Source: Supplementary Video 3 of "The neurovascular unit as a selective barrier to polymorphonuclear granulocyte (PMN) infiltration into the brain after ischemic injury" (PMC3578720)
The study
The authors locate neutrophils (PMNs) in mouse brains after temporary artery occlusion and in human stroke samples, and use a cultured blood–brain barrier model to test how PMNs interact with endothelium.

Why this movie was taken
It is the inflammatory-stimulus condition, compared with untreated endothelium and endothelium deprived of oxygen and glucose. Primary mouse brain microvascular endothelial cells, co-cultured with glia, were treated with IL-1β for 4 h, then placed in a flow chamber. Purified bone marrow PMNs were perfused over them: 4 min accumulation at 0.25 dyn/cm², then recording at 1.5 dyn/cm². Single panel, phase contrast, no fluorescent marker, 20× magnification. PMNs on top of the layer look bright; any beneath it would look dark. The filter support blurs the endothelium. Yellow, white and blue arrows were added by the authors to annotate selected cells. One image every 20 s; printed clock runs 0 to about 23 min (text says 20 min recordings). Scale bar 50 µm.

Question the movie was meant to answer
How do PMNs behave on IL-1β-treated brain endothelium under flow?

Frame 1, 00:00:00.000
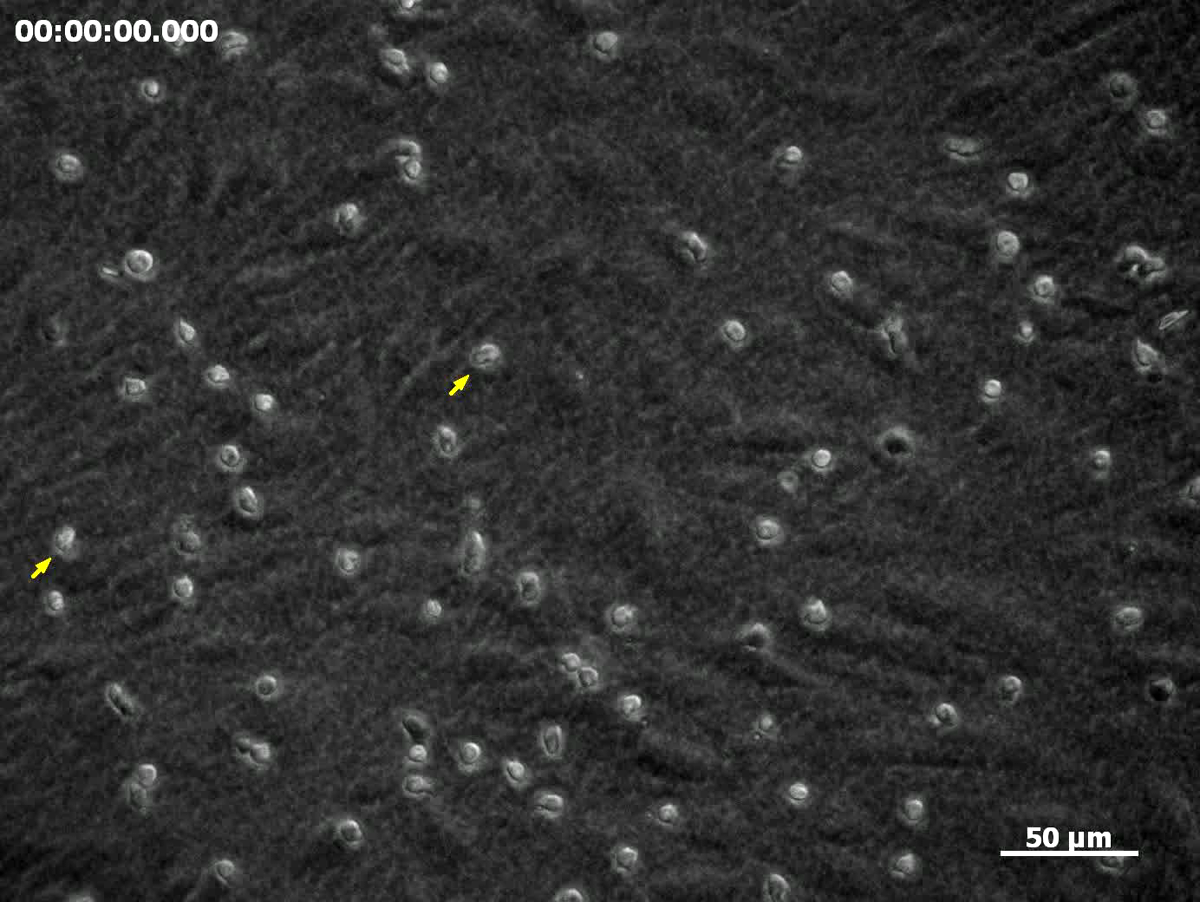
Neutrophils have already been captured from flow by an inflamed brain endothelium: about 70 to 80 sit scattered over a field roughly 430 µm wide, most of them singly. The endothelial monolayer itself shows only as a faint streaky texture, because the filter support blurs it. Four hours of IL-1β is known from other work to make endothelium display selectins, ICAM-1, VCAM-1 and chemokines. Selectins slow a passing neutrophil, chemokines activate its β2 integrins (LFA-1, Mac-1), and integrin binding to ICAM-1 arrests it; the cell then polarizes, crawls and may cross the layer. None of these molecules is labelled here.

Most neutrophils are bright, so they lie on the luminal surface. Many are still round and about 10 µm across, as expected soon after arrest, while others, including several in the close-up, are elongated or irregular, so spreading and polarization have probably begun during the low-shear accumulation. A few cells look dark; they could be beneath the endothelium or strongly flattened, and one frame cannot decide.

The experiment now asks whether these cells hold against 1.5 dyn/cm², and whether they stay put, crawl, detach or cross. The authors' arrows mark two bright cells to follow.

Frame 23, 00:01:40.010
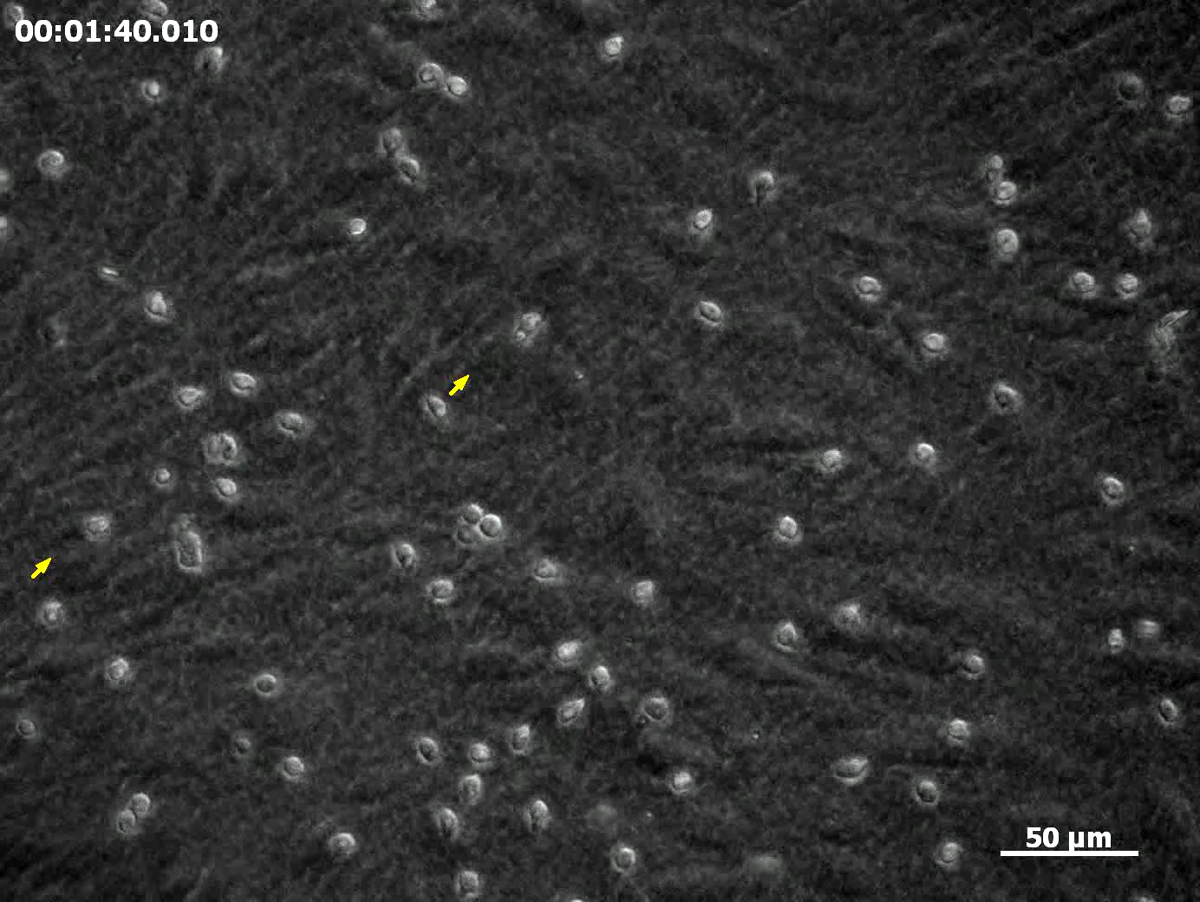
The arrested neutrophils are now crawling over the inflamed endothelium, and adhesion is holding: the population stays close to its starting size, with no mass detachment. The arrowed cells have left their starting points, the central one by about 19 µm and the one at the edge by about 12 µm in 100 s, roughly 7–11 µm/min. Neighbours head different ways and a few rounded cells barely move, so flow is not simply pushing them along. This fits actin-driven crawling, probably on β2 integrins binding ICAM-1 at the front and releasing at the rear. Changing outlines support this. Several neutrophils meet and gather into a small cluster, by chance or by local attraction.

Several initially dark cells turn bright again, and one bright cell darkens for about 20–40 s before brightening. Brief darkness therefore does not show completed crossing; it could reflect flattening or partial, reversible probing beneath the layer. No crossing is established yet.

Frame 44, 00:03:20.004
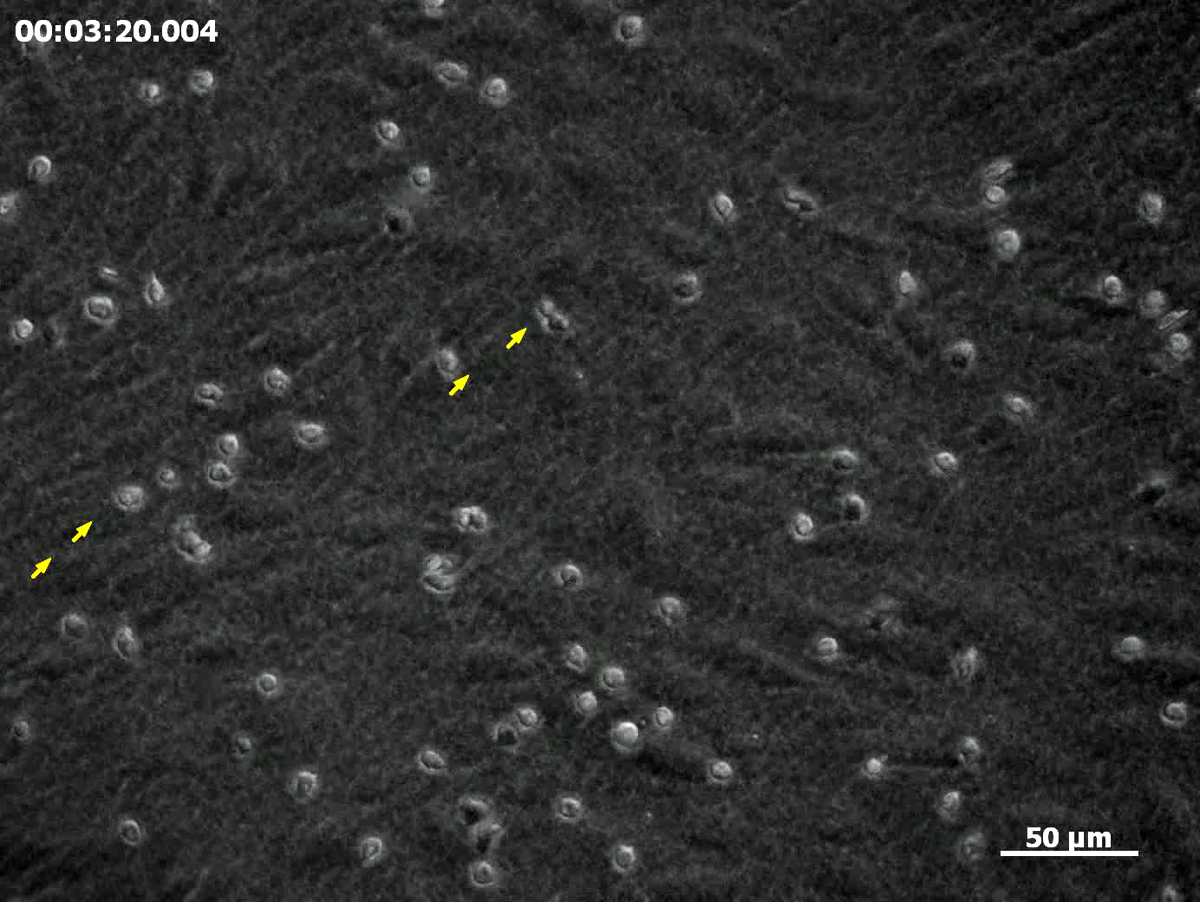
Most neutrophils keep crawling on the luminal surface, and several change contrast as they go. At least three, bright until about 2:20, turn dark-centred by 2:40 and are still so at 3:20 while moving on. Most keep at least part of a bright outline, so a flattened or shallowly probing cell fits better than one lying beneath the layer; crossing would need the whole bright body to be lost. Another neutrophil near the central arrowed track darkens at about 3:00 and is bright again 20 s later, showing how quickly this contrast can reverse.

The arrowed cells still crawl; the central one slows to about 5–6 µm/min, and the other covers about 16 µm. I would refine my earlier reading: many neighbours share a drift in roughly the same direction, so flow may bias crawling, though some oppose it.

Adhesion mostly holds. A round cell leaves the small cluster, possibly rolling off, and a bright round cell newly appears in another group; one frame cannot show whether it has arrested or is passing.

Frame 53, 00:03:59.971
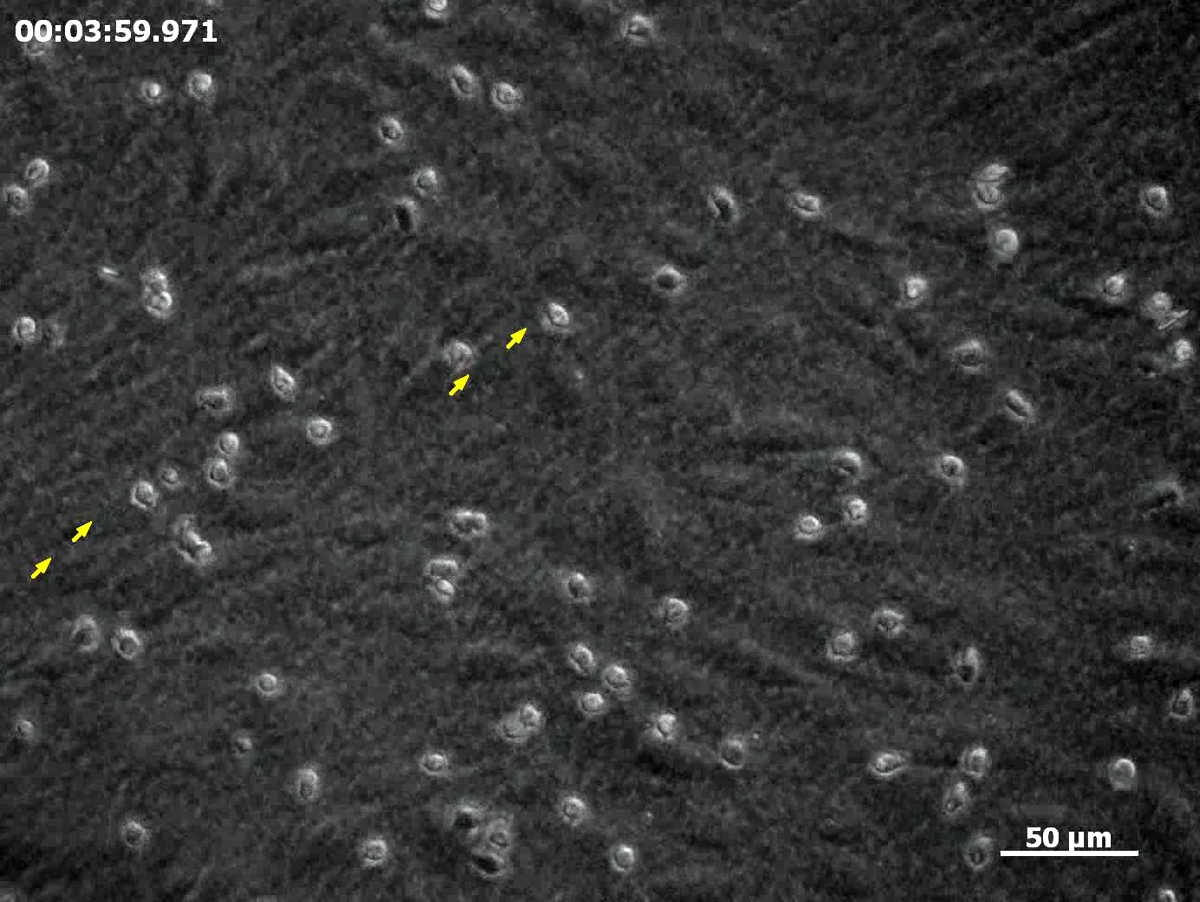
Most neutrophils stay firmly arrested and crawl, but one appears to be rolling, held only by brief bonds. A bright, round cell travels about 90 µm in each 20 s step, passing a crawling neighbour on its way. At roughly 4.5 µm/s it is far slower than a free cell at this shear, so transient, probably selectin-mediated tethers may be slowing it. It is probably the round cell that had just appeared at 3:20. Its path gives the likely flow direction, matching the shared drift. Another neutrophil shifts about 20 µm the same way in 20 s and stops beside a neighbour, perhaps slipping and re-adhering.

The edge arrowed cell crawls on at about 8–9 µm/min; the central one advances only about 4 µm and becomes more compact. One neighbour moves against the flow, which needs active motility.

Several cells dark at 3:20 are bright again, as flattening or probing would predict. A few stay dark and cannot yet be judged.

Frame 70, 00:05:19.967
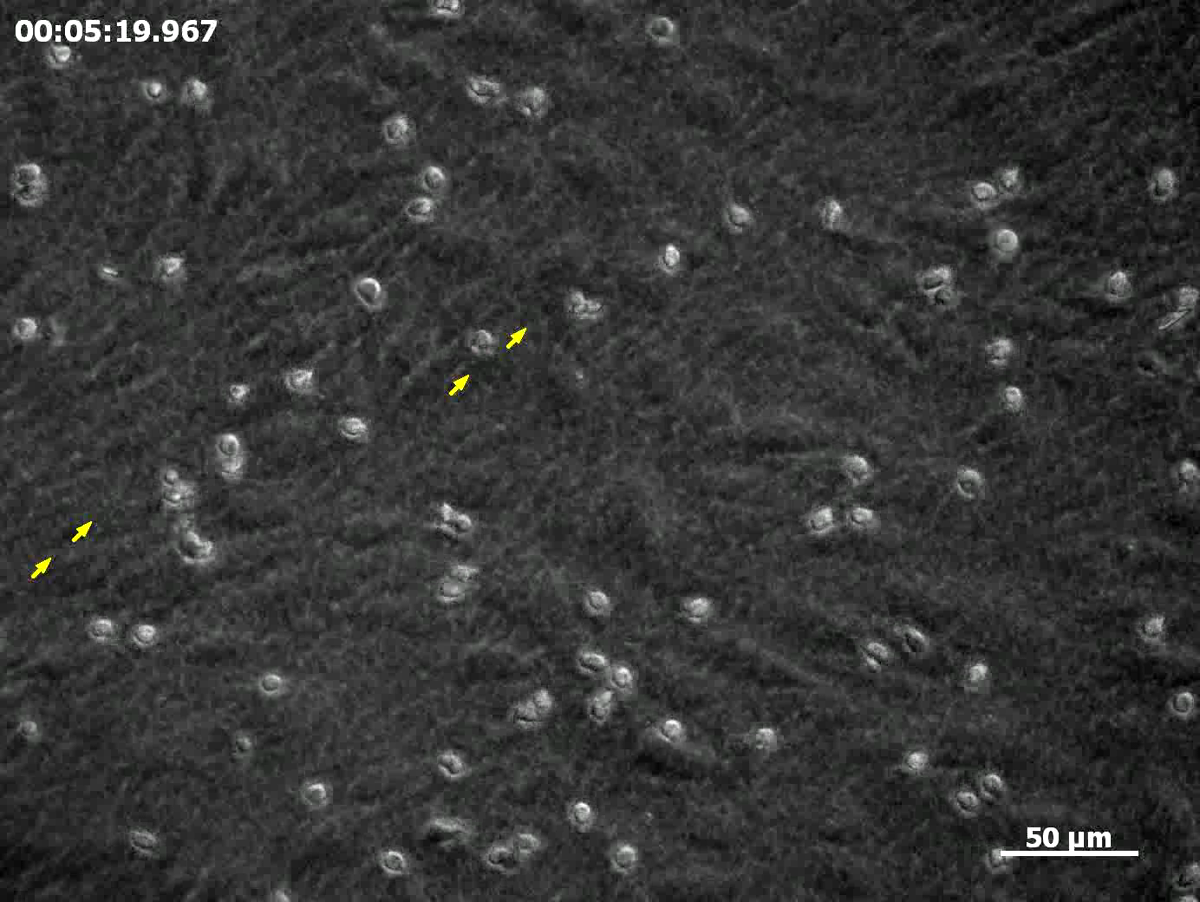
The neutrophils are still crawling luminally on firm adhesions, and one now loosens its hold and moves downstream. A bright, compact cell leaves a pair on the upstream side by about 4:40, then travels roughly 35 and 28 µm in the next two 20 s steps, at 1.4–1.7 µm/s. That is about ten times crawling speed but slower than the earlier roller, so it is probably rolling or slipping on bonds that break and re-form, perhaps selectin tethers. Arrest on this endothelium can therefore be reversed.

The edge arrowed cell covers about 12 µm and meets a small neighbour. The central one advances about 11 µm, mostly in early and late steps, and ends with a lobed outline, suggesting new protrusions. Other neighbours also pair up, by chance or by mutual attraction.

Most cells that were dark at 4:00 are bright again, so most of my remaining crossing candidates were probably flattened or probing. A dim, elongated cell in the lower group remains a possible exception.

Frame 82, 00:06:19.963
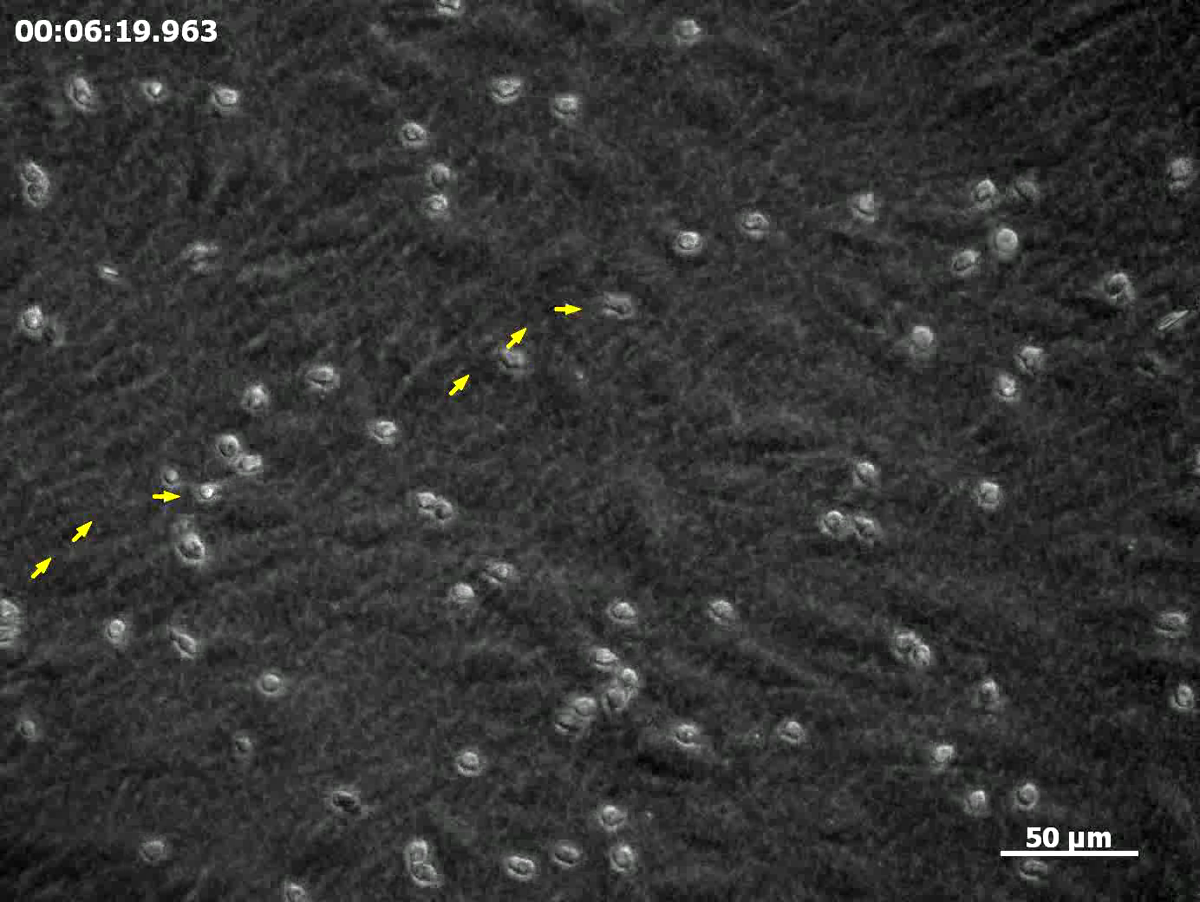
The loosely held neutrophil that had begun moving downstream keeps rolling, while the rest of the population stays put. The round, bright cell, then upstream of the central track, moves about 40 µm in the first 20 s, to a neighbour, then about 33 µm to the arrowed cell, at nearly 2 µm/s. It has thus been moving for some 80 s at 1.4–2 µm/s, faster than crawling but too slow for an unbound cell, so weak, short-lived bonds, perhaps selectin tethers, probably carry it. It brushes both neighbours without stopping. By 6:20 it has gone; a bright cell newly seen roughly 130 µm downstream may be it.

Most other neutrophils keep crawling luminally. The two arrowed cells cover about 11–12 µm, and many neighbours shift similarly with the flow. Several rounded cells stay fixed, so arrest does not always lead to crawling.

The neighbour contacted by the roller darkens for 20–40 s and then brightens, again suggesting flattening or probing. The central arrowed cell is dim only at the end, too briefly to call crossing. My remaining dim candidate in the lower group seems to move upstream and brighten beside another cell, so it was probably still luminal.

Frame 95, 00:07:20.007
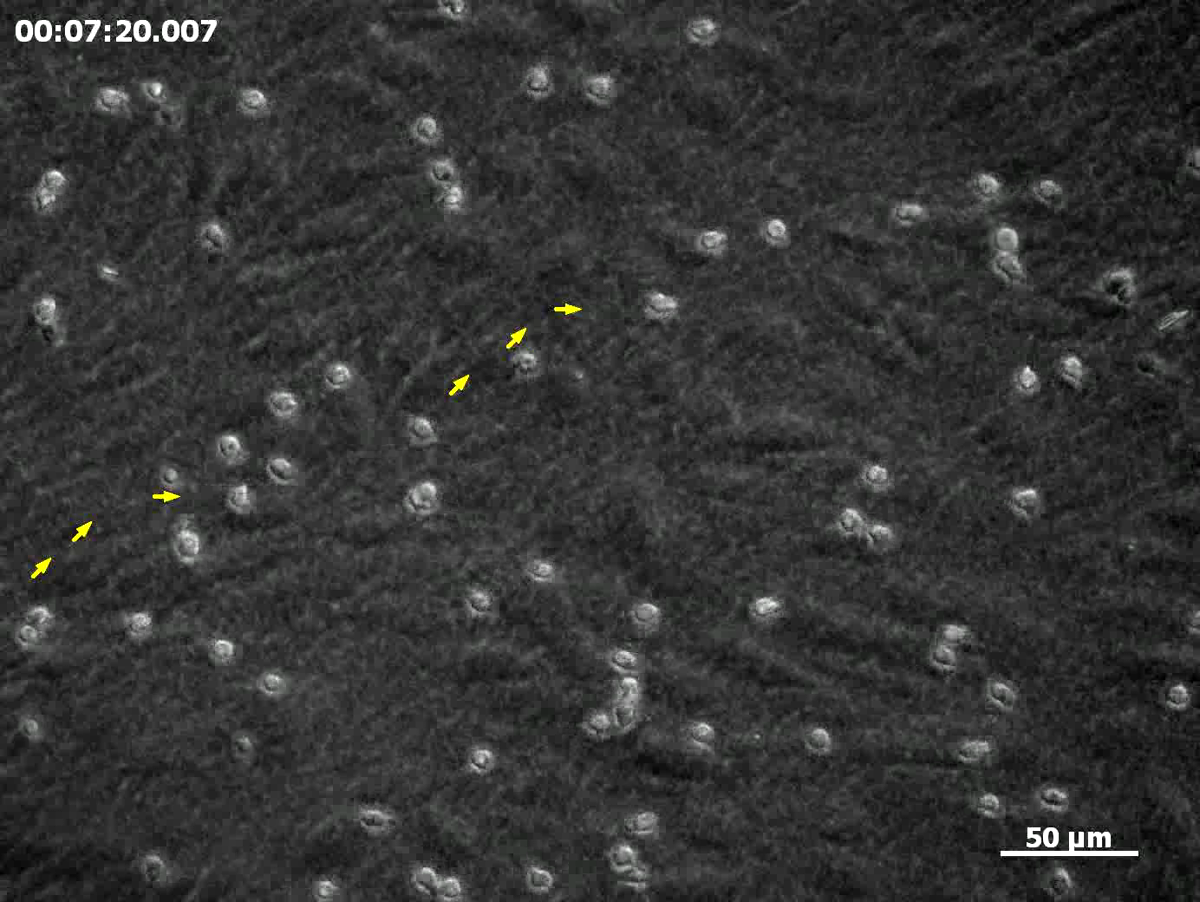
Most neutrophils keep crawling on the luminal surface, while one loosely held cell is carried further downstream. The round, bright cell, possibly the roller I last saw, has left its place by 6:40. A third cell then appears beside a crawling pair, about 50 µm downstream, and is gone by 7:00. If this is the same cell, it averaged about 2.5–3 µm/s, which fits rolling with brief stops at a neighbour.

The central arrowed cell covers about 16 µm and the edge one about 12 µm. Many others also advance 9–16 µm with the flow, but several stay fixed, so adhesion strength or activation probably differs between cells. One crawler runs into a stationary round cell and stays in contact.

Dark phases reverse again: the central arrowed cell brightens, and a crawler in the lower part of the field, dark through 6:40, is bright by 7:00. A nearly stationary cell near the downstream edge develops a dark margin, probably flattening or probing; no crossing is established.

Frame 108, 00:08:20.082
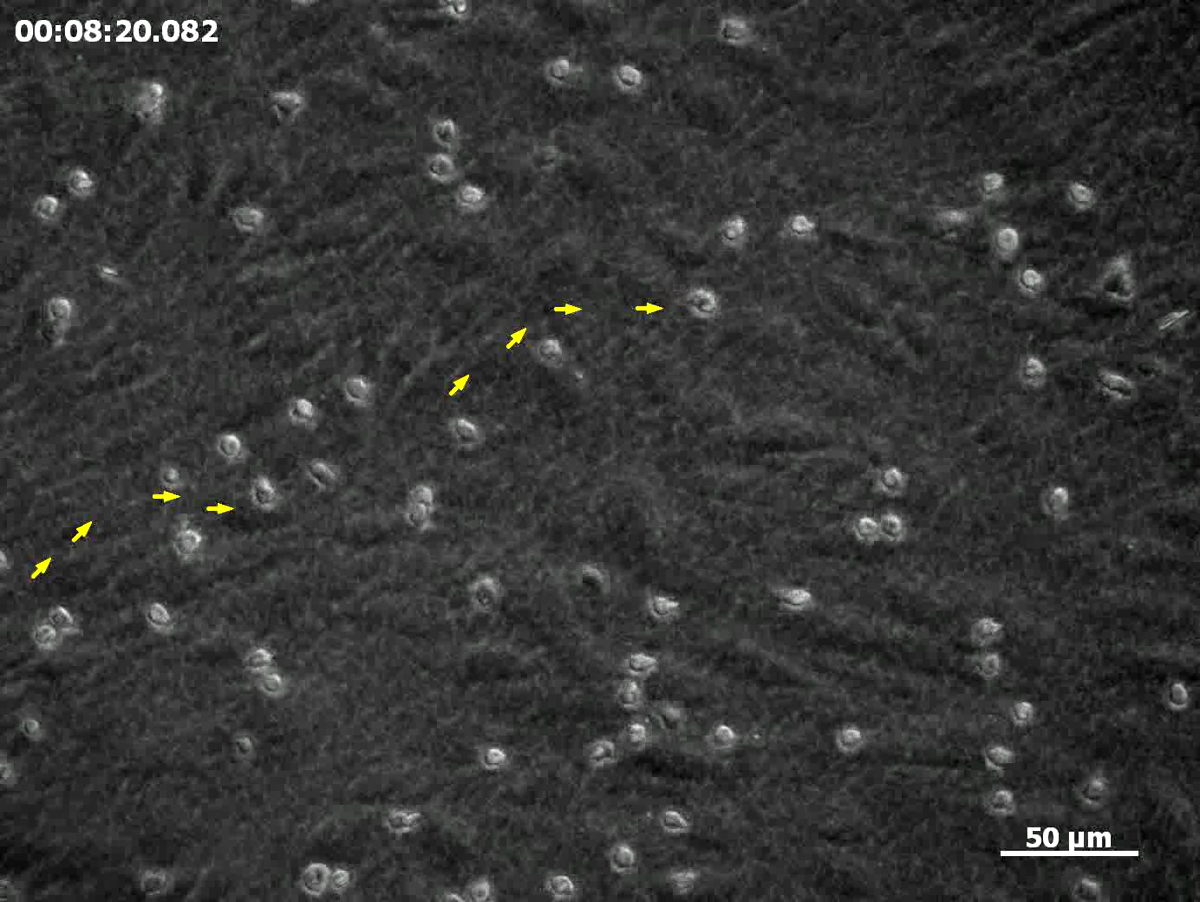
Most neutrophils go on crawling along the luminal surface, and their contacts with one another prove temporary. The cluster in the lower centre loosens into a chain, and a pair near the downstream edge separates as one partner moves on and the other stays. The central arrowed cell covers about 15 µm and the edge one about 8 µm, while several neighbours barely move.

A round, bright cell appears at the lower upstream side by 8:00 and is gone by 8:20, when a similar cell sits about 70 µm downstream against a crawler. If it is the same cell, it travelled at about 3.5 µm/s, consistent with rolling and perhaps with being stopped by the neighbour.

Several crawlers, including one behind the central arrowed cell, darken and brighten again, as expected for flattening or probing. The nearly stationary cell near the downstream edge is different: it has spread into a triangular dark area that lasts at least 40 s. It may be strongly flattened or starting to cross. A cell leaving the cluster has also been dark since 8:00, too briefly to judge.

